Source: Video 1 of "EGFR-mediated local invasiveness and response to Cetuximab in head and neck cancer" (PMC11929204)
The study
The authors grow human head and neck cancer cell lines as spheroids, embed them in type I collagen in serum-free medium, and study how signalling through the EGF receptor and its inhibitors affects the cells' behaviour in this 3D model.

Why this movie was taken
It is part of the basic description of the model. Spheroids of FaDu cells (hypopharyngeal carcinoma, wild-type EGFR) are filmed side by side. The three conditions are serum-free medium (control), high-dose EGF (9 nM), and high-dose EGF plus Cetuximab (10 µg/mL), an antibody against EGFR. The panels carry no treatment labels; left to right they are probably in that order, but this is inferred. The images are greyscale and appear to be phase contrast, with no fluorescent marker shown. The printed clock runs to 48:00 h; 145 frames, about 20 min apart. No scale bar.

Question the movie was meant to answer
How do the spheroids and their surroundings change over time under each treatment, and do the treatments differ?

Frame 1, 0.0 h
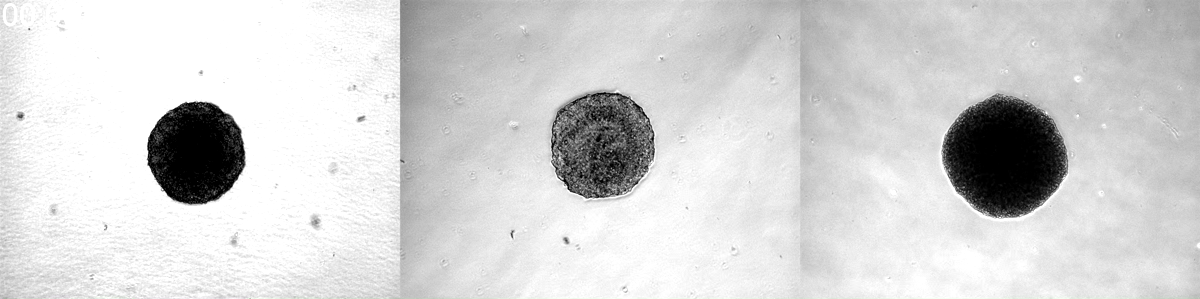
Each spheroid is a ball of hundreds to thousands of FaDu carcinoma cells, held together by cell-cell junctions (in epithelial cells typically E-cadherin linked to contractile actin) and surrounded by type I collagen. Surface cells can grip this matrix through integrins, pull on it and, with proteases such as MT1-MMP, open paths through it. EGF binding makes EGFR dimerise and signal through ERK and PI3K. In other carcinoma work, this signalling drives division, and when strong and sustained it can loosen junctions and promote motility. Cetuximab occupies the receptor's ligand-binding region and keeps EGF out. With no serum supplying other growth factors, the comparison asks whether EGF makes the cells leave the spheroid and whether that depends on EGFR.

At the start all three spheroids are cohesive: their outlines are rounded, with only shallow bumps and corners, and no strands or escaped cells are evident in the collagen. The close-up of the presumed EGF plus Cetuximab spheroid shows densely packed cells right to a sharp border. Its dark core reflects thickness and exposure, so it cannot be read as necrosis, nor can the paler presumed EGF spheroid be read as healthier. The presumed Cetuximab spheroid starts largest, so each should be judged against its own starting size.

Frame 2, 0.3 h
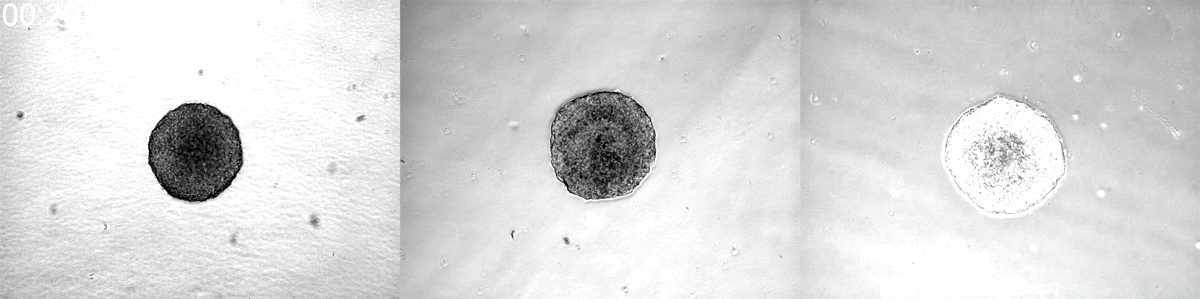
The three spheroids remain cohesive over these first 20 minutes, with no strands or detached cells in the collagen and no difference in behaviour between the presumed treatments. The presumed Cetuximab spheroid turns from almost black to nearly white, but its cells have not cleared or died: it keeps its size and the same blunt corners, so this is an illumination or phase-contrast shift. The paler control has the same kind of explanation, and the small differences in apparent width are within what a change in edge contrast can produce.

The lack of movement fits the timescales. In other epithelial cells, EGF activates EGFR and ERK within minutes, but the new gene expression, junction loosening and matrix remodelling needed for invasion usually take hours. Signalling may therefore already differ between the spheroids, but this unlabelled movie cannot show it; only later changes in border shape or in the surrounding collagen could.

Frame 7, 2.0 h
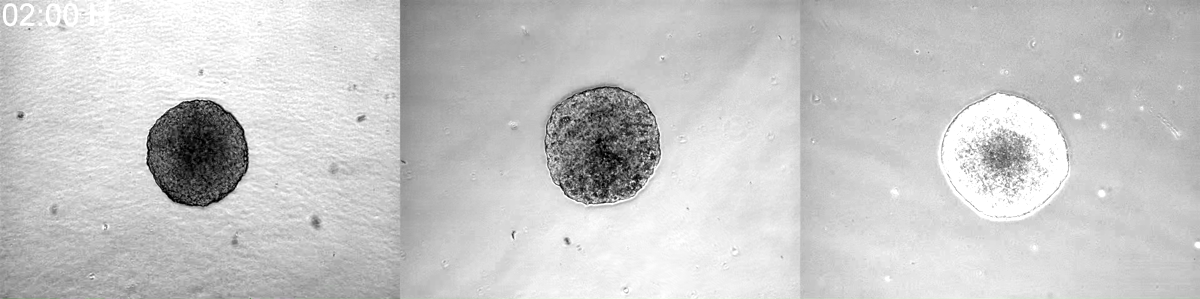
All three spheroids are expanding while staying cohesive. Between 0.3 and 2 h the presumed EGF spheroid widens by about 10%, the control by about 8% and the presumed Cetuximab spheroid by about 6%. Particles in the gel stay put or, next to the control, are nudged slightly outward, so this is real swelling and not a magnification change, and there is no sign yet of cells pulling the gel inward. Division alone is unlikely to explain it: 8-10% in diameter would mean about a quarter to a third more volume if the ball grew equally in all directions, too much for typical carcinoma cell cycles. More likely, the aggregate is relaxing or flattening after embedding, with surface cells perhaps gaining grip on collagen; osmotic swelling is also possible.

Because the control expands too, added EGF is not required, and these differences are too small to rank treatments. The presumed EGF spheroid looks more coarsely mottled, which could mean its cells are loosening or rounding, but focus could contribute. No cells or strands have entered the collagen.

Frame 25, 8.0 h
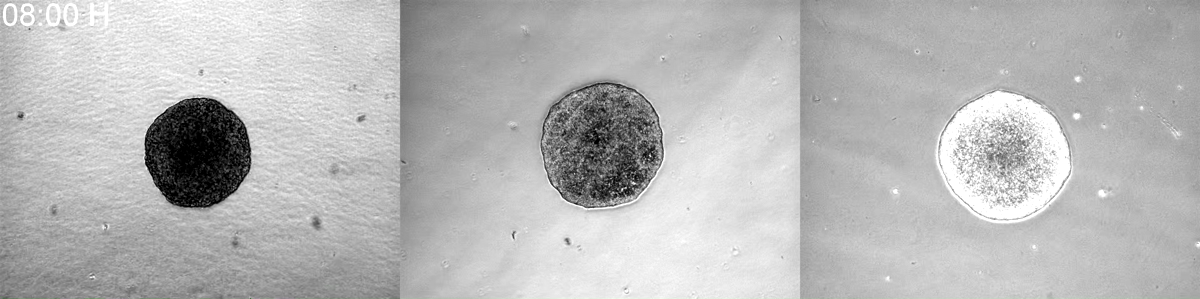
All three spheroids keep swelling gently, and none has begun to invade. From 2 to 8 h the presumed EGF spheroid widens by about 6% and the control and presumed Cetuximab spheroids by about 4%. Control growth is mostly over by 4-5 h and the presumed EGF spheroid levels off by 6-8 h. That slowing fits a spheroid adjusting to its new matrix, with cell-cell tension and collagen resistance coming into balance, better than proliferation, which should continue steadily. The presumed Cetuximab spheroid differs: it keeps widening slowly, without levelling off by 8 h, so its adjustment is slower or something else, such as division or flattening, contributes. Particles in the gel are not drawn inward around any spheroid, so none contracts its matrix visibly.

The presumed EGF spheroid loses its coarse mottling and its border becomes smoother, so its cells are probably re-packing; this weakens my earlier suggestion that they were loosening. The control darkens strongly while its surrounding gel dims by less than a tenth. Its cells may be scattering more light through thickening or denser packing, which would argue against simple flattening, but contrast drift is possible and brightness cannot show death.

Eight hours of presumed EGF has produced no strands or escaping cells, so any EGFR signalling has not yet visibly broken cohesion.

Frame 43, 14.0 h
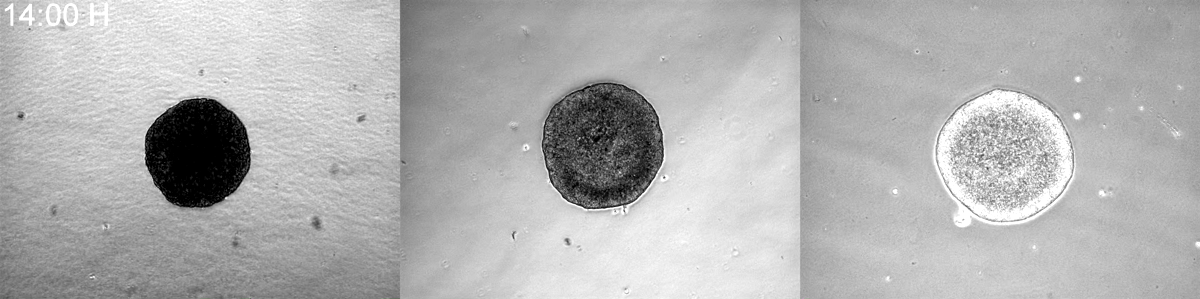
Two of the spheroids begin releasing cells at their surfaces, the first break in cohesion. At 9.7 h the presumed EGF spheroid pushes a pointed process out of its rim; this lengthens, rounds up into a separate cell-sized body by about 10.7 h, then barely moves until 14 h. A second body leaves the opposite flank at about 11.7 h and travels roughly a quarter of a spheroid radius into the collagen by 14 h, briefly elongating on the way, and others appear on the lower rim from about 13 h. The pointed process and the travel fit active escape better than loose or dying cells being extruded, although the stalled body could be either. The rounded shapes between moves would suit amoeboid-like or intermittent migration.

The presumed Cetuximab spheroid also pushes out a bud at one spot from about 9.3 h, which grows into a larger, rounded clump still against the border. Cell release is therefore not clearly prevented by EGFR blockade; a local weak point in the surface could produce it. The control shows none.

The control and presumed EGF spheroids keep constant widths, so any division there is not yielding growth. The presumed Cetuximab body widens by another 3%, slowly and steadily, which division, flattening or edge contrast could explain. The presumed EGF spheroid's interior evens out and gains a darker band near part of its edge, probably continued re-packing.

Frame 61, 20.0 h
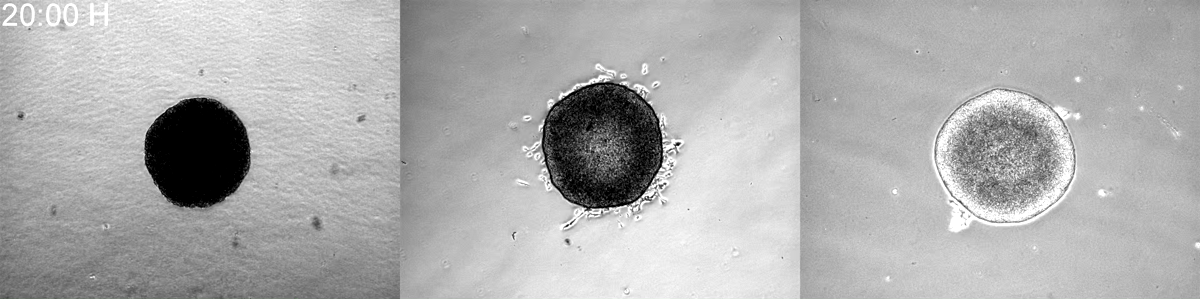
The presumed EGF spheroid now starts to disseminate: cells leave around most of its rim, sparsely at 15-16 h and then in rising numbers from 17 to 20 h. Many are elongated and point outward, and several sit fully separate in the collagen, so most look like active migrants. The main body keeps its width and sharp border, which suggests surface cells detach singly or in small groups while the rest stays cohesive. A lag of 15 h or more before this wave fits EGFR-driven gene expression, with junction loosening and collagen remodelling probably following, though none is shown directly. Its interior also becomes zoned, with a dark outer zone around a paler centre from about 16 h; cells may be thicker or denser near the surface, but optics could contribute.

The presumed Cetuximab spheroid releases cells at only two sites. Its original bud extends a rounded tip on a narrow bridge by 17-18 h, then becomes a broader clump by 20 h; a second outgrowth begins around 17 h. If the panel order is right, blockade limits exit without abolishing it. The control releases no visible cells, so serum-free collagen alone has not triggered escape.

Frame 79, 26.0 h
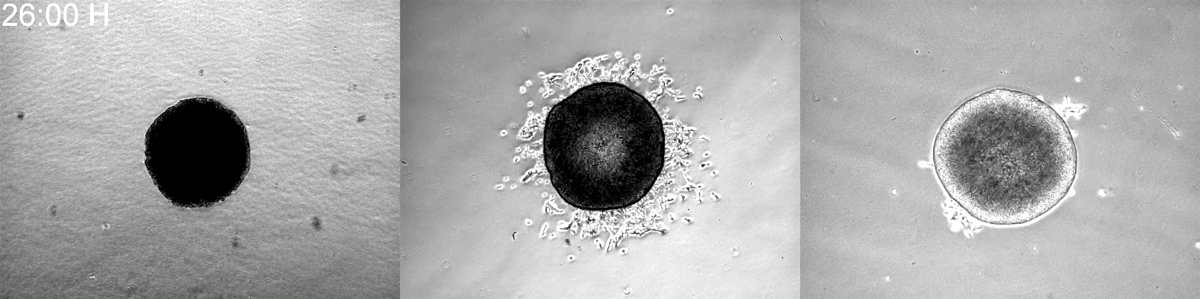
The presumed EGF spheroid moves from first escape to sustained dissemination, as its scattered emigrants become a corona of cells around the whole rim. The front advances steadily, with most of the outermost cells ending roughly three-quarters of a spheroid radius into the collagen. One lone rounded cell runs well ahead, reaching about one and a half radii by 26 h after covering roughly a third of a radius every 2 h, so cells can travel this matrix without a group or a long shape. Most cells are separate or in loose groups, many elongated, with a few short branching chains still attached to the rim, so cell-cell adhesion is probably lost at or soon after exit while integrin-based traction carries cells outward. The main body neither shrinks nor loses its sharp border, so the cells leaving are probably a small fraction of the total, perhaps partly replaced by division.

The presumed Cetuximab spheroid's two outgrowths become splayed groups containing elongated cells, so they are probably motile cells rather than passive extrusions. A third site opens on its flank around 22-23 h, with tiny bumps elsewhere by 25-26 h. These cells stay near the border, suggesting that blockade restrains exit and spread incompletely; residual EGFR signalling or another pathway could drive them. The control still releases none.

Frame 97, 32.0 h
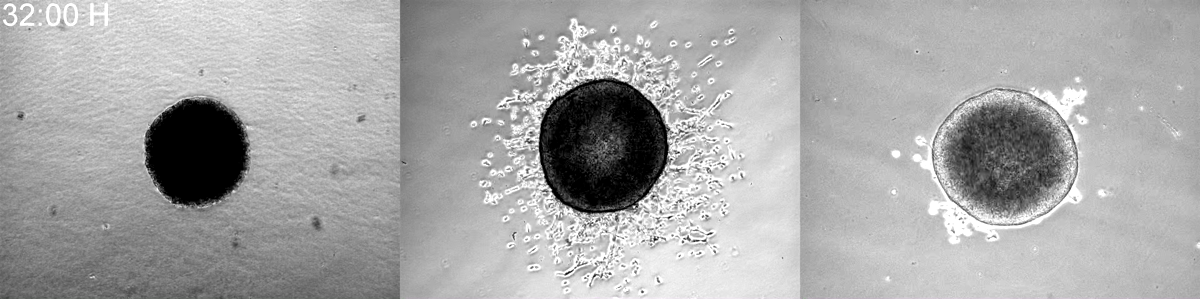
The presumed EGF spheroid keeps feeding an advancing, thickening corona: the leading cells now lie roughly one spheroid radius or more into the collagen, and new cells fill the space behind them throughout the interval. Many elongated cells point outward, and on one flank some line up in short radial files. Followers may be using collagen that leaders have aligned or opened, though neither fibres nor proteolysis are visible. Rounded single cells are also common, so movement may be mixed amoeboid and mesenchymal, or some cells may be dividing or dying. The main body gradually widens by about 4-5% despite losing cells. Loosening or flattening probably outweighs the loss; division may add little, since this EGF dose did not raise FaDu cell numbers over 72 h in flat culture (PMC6177200).

In the presumed Cetuximab spheroid, the outgrowths now shed separate, mostly rounded cells, clearest from 30 h. Blockade therefore does not prevent detachment, but the cells remain few and within about half a radius of the border, and the body stays smooth, widening by only about 1%. The control releases no visible cells. Its outline holds, but its outermost layer becomes more translucent, perhaps by thinning or loosening at the surface, though this may be optical.

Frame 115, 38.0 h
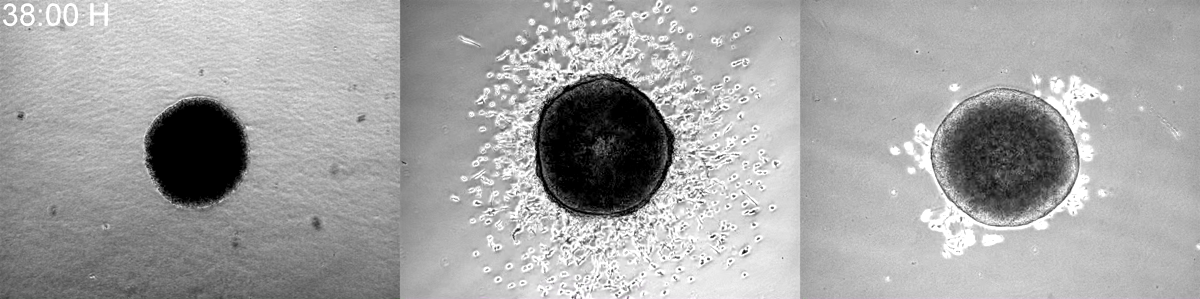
The presumed EGF spheroid continues to disseminate, and its own surface now starts to loosen. The corona fills in, and its outermost cells pass beyond the field above and below the spheroid, so the full spread can no longer be followed there. Most emigrants remain separate. Short or rounded forms are common and radial files are less distinct, which gives little support to my idea of followers using leaders' tracks. The body widens by about 5-6%, faster at 36-38 h than before, as its smooth border gains bumps and a partial outer fringe. Cells probably accumulate at the surface before leaving, though overlying emigrants could contribute; division may help replace losses. Its pale centre shrinks to a small spot as the dark zone extends inward, perhaps by thickening or re-packing of the core.

The presumed Cetuximab spheroid's outgrowths enlarge, especially on the flank opposite the upper clump, and patches now occupy several parts of its rim. They mix clumps with separate cells, all within about half to two-thirds of a radius, and the body stays smooth, widening by only about 1%. Escape through blockade is therefore spreading slowly, by residual EGFR signalling or another route. The control still releases no visible cells.

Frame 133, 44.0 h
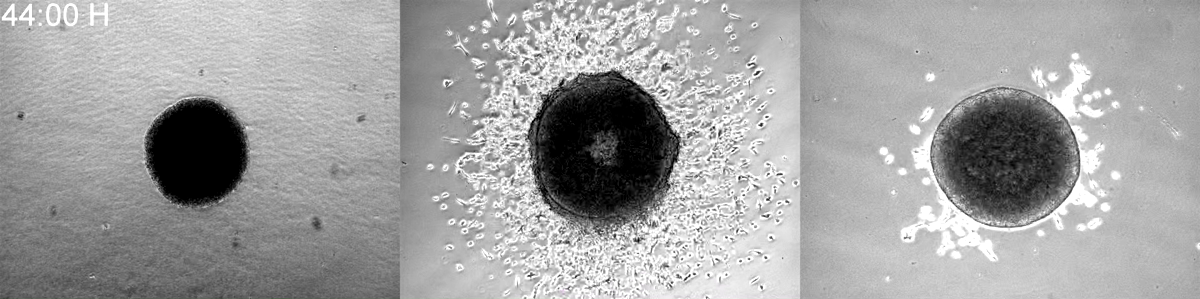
The presumed EGF spheroid is now losing its smooth border as well as single cells, so its surface layer is breaking down. A ragged, cell-textured fringe thickens outside the old margin, fastest on the lower rim, where the edge blurs by 43-44 h, while one flank draws out into a blunt point. The old margin persists inside this fringe with little change in diameter, so the several-percent widening is mostly loosened cells collecting outside it, not core growth; this supports accumulation before exit, though overlying migrants could still add to it. The core's pale centre stops shrinking after about 38 h and now grows slowly while becoming more distinct. Thinning, local loosening or cell death could explain that reversal, but so could optics.

The presumed Cetuximab spheroid's outgrowths open into branching, irregular groups and shed more separate cells, the farthest now about three-quarters of a radius out. The body stays smooth and widens by only about 1%, so blockade probably preserves most surface cohesion while local escape continues. The control still seals its surface, so serum-free collagen alone still triggers no visible escape.

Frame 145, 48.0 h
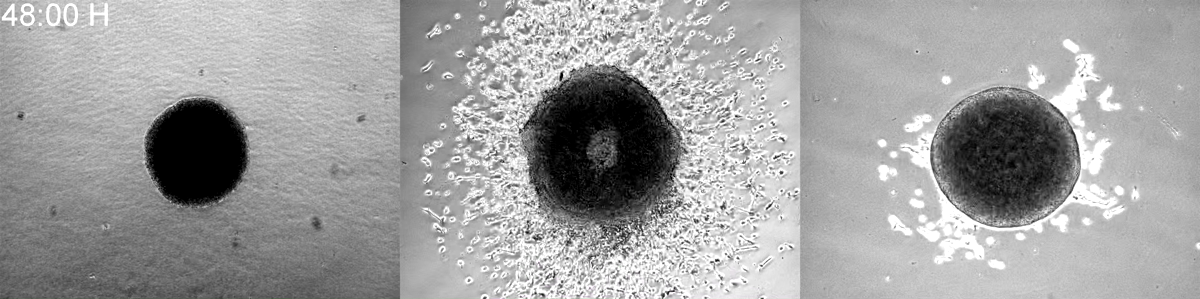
The presumed EGF spheroid's surface breakdown now reaches the old margin. That inner boundary fades along the lower and side rims, mostly after 46 h, and the lower edge becomes a diffuse gradient into a dense crowd of small, closely spaced cells. Surface cells there probably lose junctions faster than they migrate away, although overlying cells or focus could also hide the boundary. The pale centre becomes rounder and more evenly defined, and its area grows by about a third to two-fifths since 44 h. A core that is thinning or dying could enlarge this way, but a transmitted-light image cannot prove either.

The presumed Cetuximab spheroid's lower outgrowth breaks into scattered groups by 46 h, while the upper branch and one flank extend outward, the latter with elongated cells. The farthest cells reach about three-quarters to nine-tenths of a radius, still few, and the body stays smooth.

The control remains sealed at 48 h. If the panel order is right, EGF drives widespread escape largely through EGFR, and Cetuximab restrains it incompletely; one spheroid per condition cannot show how reproducible this is.

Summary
Each spheroid balances cell-cell cohesion against traction on, and remodelling of, the surrounding collagen. In FaDu cells, 9 nM EGF weakens cell-cell contact and lowers E-cadherin in flat culture (PMC6177200), which would shift that balance toward escape. Here all three spheroids first swelled while staying cohesive, mostly by 4-5 h in the control, probably adjusting to the gel. The control then kept its outline and released no visible cells through 48 h. The presumed EGF spheroid released a few cells from about 10 h, one of them travelling outward, and released cells around most of its rim by 17-20 h. By 38 h its mostly separate cells formed a dense corona passing beyond the field. Its surface loosened from about 36 h, and by 46-48 h the old margin was breaking down, so escape progressed from individual cells to the surface layer. The presumed Cetuximab spheroid budded at one site from about 9 h and at others from 17 h. By 48 h its patchy outgrowths reached almost one radius out, around a smooth body. Molecular steps such as junction loss and proteolysis were not visible.

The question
Partly answered. The spheroids clearly differ: at 20 h the presumed EGF spheroid releases cells around most of its rim, the presumed Cetuximab spheroid at two sites and the control nowhere. The 38 and 48 h frames widen this contrast. If the panel order is right, EGF triggers dissemination largely through EGFR, and Cetuximab restrains it without abolishing it. That matches FaDu spheroids in Matrigel, where the same antibody dose cut EGF-driven invasive area by 95% but distance by only 61% at 72 h (PMC10463398). The surroundings change mainly by filling with cells; collagen fibres cannot be resolved, and particles in the gel, followed to 20 h, hardly move, so no spheroid visibly contracts its matrix before or at first escape. The order is inferred, each condition has one spheroid, starting sizes differ, and no panel shows Cetuximab without EGF. The movie therefore cannot establish reproducibility, mechanism or the antibody's own effect.

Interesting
First, escape under presumed blockade is focal, starting at a few sites that enlarge. Weak surface spots, poor antibody access or cells with residual or alternative signalling could explain it. The pattern is clear, the cause uncertain. Staining for phospho-EGFR, phospho-ERK and bound Cetuximab at outgrowths, across several doses, would test this.

Second, the presumed Cetuximab body widens slowly and steadily, by about a tenth between 8 and 38 h, while the control's outline stays flat. Blocked cells may still divide or the body may flatten; edge contrast could contribute. Confidence is moderate for the widening, low for its cause. EdU labelling and 3D volume measurement would separate these.

Third, presumed EGF cells leave mainly singly before the surface layer breaks down, and a pale centre, present from about 16 h, shrinks until about 38 h and then enlarges. Junction loss may spread inward, while the centre could be dying, thinning or optical. Companion movies of the same two spheroids add a fluorescent signal, of unknown identity here, that starts in the core of both. In the presumed EGF spheroid it spreads to the rim and into emigrants; in the presumed Cetuximab spheroid it stays mostly central, with a few labelled cells outside. Labelled core cells may move outward, or a reporter may switch on. Confidence is moderate for the sequence, low for the centre. Live E-cadherin imaging, photolabelling of core cells and sectioning with a caspase stain would test these.

